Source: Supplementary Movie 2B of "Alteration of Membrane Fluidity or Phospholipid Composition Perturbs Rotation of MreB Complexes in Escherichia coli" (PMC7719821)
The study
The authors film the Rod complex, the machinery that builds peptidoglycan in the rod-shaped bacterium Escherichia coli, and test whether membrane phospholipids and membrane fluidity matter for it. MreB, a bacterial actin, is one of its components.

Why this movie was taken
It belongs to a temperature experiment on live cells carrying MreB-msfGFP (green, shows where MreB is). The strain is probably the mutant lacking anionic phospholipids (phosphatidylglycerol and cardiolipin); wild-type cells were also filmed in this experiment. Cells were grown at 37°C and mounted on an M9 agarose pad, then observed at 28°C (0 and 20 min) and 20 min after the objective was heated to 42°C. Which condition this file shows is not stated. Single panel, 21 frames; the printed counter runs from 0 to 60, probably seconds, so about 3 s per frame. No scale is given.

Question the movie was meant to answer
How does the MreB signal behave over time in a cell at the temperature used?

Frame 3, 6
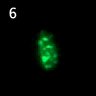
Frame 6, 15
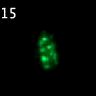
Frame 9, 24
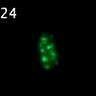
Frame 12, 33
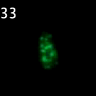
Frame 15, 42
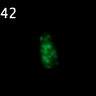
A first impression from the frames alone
One MreB focus appears to go out to a flank, dwell, turn back and cross the cell, as a filament circling the girth and returning on the other face would. Seen: the notes describe two tracks, a weak focus leaving the midcell band (clock 6-15) and a flank focus crossing the cell (33-51). By eye these can be linked through every frame as one object. It moves outward by roughly 15% of the cell's apparent width until about 15 s, stays nearly still until about 30 s, then returns and crosses about half the width. Its largest steps are near the cell's midline (36-51 s), and it slows again near the far flank. Established: Rod-linked MreB moves around the circumference, and steady circling seen in projection slows at the edges, reverses, and is fastest at the midline. Inference: this may be one filament carried over most of a half turn and seen on both membrane faces, so the slowing and the 'pauses' in the notes could be geometry rather than stalling. If so, flank-to-flank time is about 35-40 s, which for an assumed 1 µm width means roughly 40 nm/s along the wall, above most of the projected speeds in the notes. A true reversal of the Rod complex on one face is the more novel alternative. The weakest link is 36-42 s, when the focus merges with the band.

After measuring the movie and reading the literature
An MreB spot seems to circle the cell
One bright spot of the bacterial actin MreB drifts to one side of the cell, seems to stop and then crosses over, which fits a spot moving steadily around the cell as MreB is already known to do, although the movie has no depth information to prove it.

MreB filaments travel around the girth of rod-shaped bacteria as the cell wall is built. In a movie that shows both faces in projection, such a filament should slow at the side, turn back and run fastest across the middle. The first reader proposed that one focus does this. The test that would settle it, depth, cannot be run on these files.

What is seen is 1 focus in 1 cell. It appears beside the midcell band at 6 s, moves about 2.2 px to the left flank by 18 s, stays until about 30 s, and crosses about 9 px to the right by 60 s. Seventeen of 18 frame-to-frame links are clear; the exception is 42 to 45 s, after which a second focus merges with it. It nears, but does not reach, the far flank. The early leg lies in bright, partly saturated frames and is the weaker half.

Circling or reversal is inference. A free sinusoid beats a pause-and-reverse model by 2-4 AICc units, which is suggestive only. Its centre falls on the cell axis, and the return path lies 0.75-1.5 px further along the cell than the outward one, as for a slightly tilted hoop. Against this, the amplitude is smaller than the half-width; holding it at 7 px makes pause-and-reverse the better model; and band kymographs of the same focus put the centre 2-5 px off the axis. I therefore hold circling at about 65%.

The half turn takes 47 ± 5 s, longer than the reader's 35-40 s. With an assumed radius of 0.45-0.6 µm the wall speed is 30-40 nm/s, within the 10-40 nm/s expected for Rod complexes but at or above the top of the paper's 42 °C mutant values. Pixel size and condition are unstated.

One of 3 other movies examined shows the full shape (Video_7, one hand-seeded track); Video_8 shows a dwell and crossing; Video_5 is almost static.

The paper already says MreB rotates around the long axis, marks foci on opposite sides 40 s apart, and plots speeds; I found no individual path. Full-circumference tracking, with reversals and pauses, is published for B. subtilis, while reversals were nearly absent in another survey. This is a real focus whose motion most likely illustrates known behaviour. The lesson is that apparent stalling at a flank need not be stalling. A same-face reversal remains possible at about 15%.

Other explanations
Stall then reversal on the same face: about 17%. For: slightly lower raw residuals, better than a sinusoid held at amplitude 7 px, and reversals and pauses are established in B. subtilis (PMC11208587). Against: AICc by 2-4, path not retraced. A reversal with a small axial offset is not excluded.

Identity swap at 42-51 s with the right-flank focus: about 15%. For: the two merge, amplitude falls to about 40, and the 42 to 45 s link is 1.6 against 2.7 px. Against: the crossing ridge is continuous, and 17 of 18 links are clear.

Drift, bleaching or display scaling: about 3%. The left edge creeps inwards about 2.5 px as the signal fades, which could affect the small outward leg but not the 9 px crossing.

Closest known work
Nearest opened: PMC11208587 (passages). Tracks MreB around the whole circumference of B. subtilis in vertically held cells; long processive runs with frequent reversals and pauses. Same: circling beyond one face, and the rival behaviours. Differs: species, true circumferential geometry, single molecules. Left as new here: only one E. coli example seen in side projection, not a new phenomenon.
PMC5467245 (passages): TIRF of MreB in B. subtilis and E. coli; pauses under 2% and arguably one reversal in 312 kymograph traces. Differs: one face only, and that passage appears to concern mainly B. subtilis.
PMC7089770 (passages): E. coli MreB-msfGFP rotation; Rod-complex speeds of 10-40 nm/s expected. No flank turning in the passages read.
PMC6946637 (passages): review stating that MreB rotates perpendicular to the long axis.
van Teeffelen et al. 2011 (tried as PMC3179079): not in the open collection, not read.

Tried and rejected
- Automatic 2D linking: recovers frames 3-16, then breaks at the merge. Shuffled frames gave similarly long tracks (median longest 19 against 21), so track length is not evidence.
- 2D Viterbi: missed this focus, and crashed on the Video_5 control.
- Band Viterbi on raw kymographs: traced the dwell-cross path at s = -3 and -1, but with fitted centres +4.5 and +5.0, against my reading. Bands with range of 6 px or more: 3 of 14 in the main movie, 1 of 14 in Video_5 (median range 3.75 against 1.0 px). It locked onto edges in Video_7.
- Median-subtracted version: 11 of 14 hits in both the main movie and nearly static Video_5, so it fails its negative control and is not used.
- Video_8 track 3B-a: fits only with its centre at the -6 bound; not counted. Video_8 track 3B-b (centre 0.0, half turn 54 s) covers dwell and crossing only.
- Spot width as a depth cue: no clear difference between legs.
- Videos 7 and 8 hold each image twice (diffs printed for Video_7; Video_8 looks the same in the kymographs of), so their spacing is about 10 s and tracks are coarse and hand-seeded. In Video_7, 2 of 12 points had no peak within 4 px.

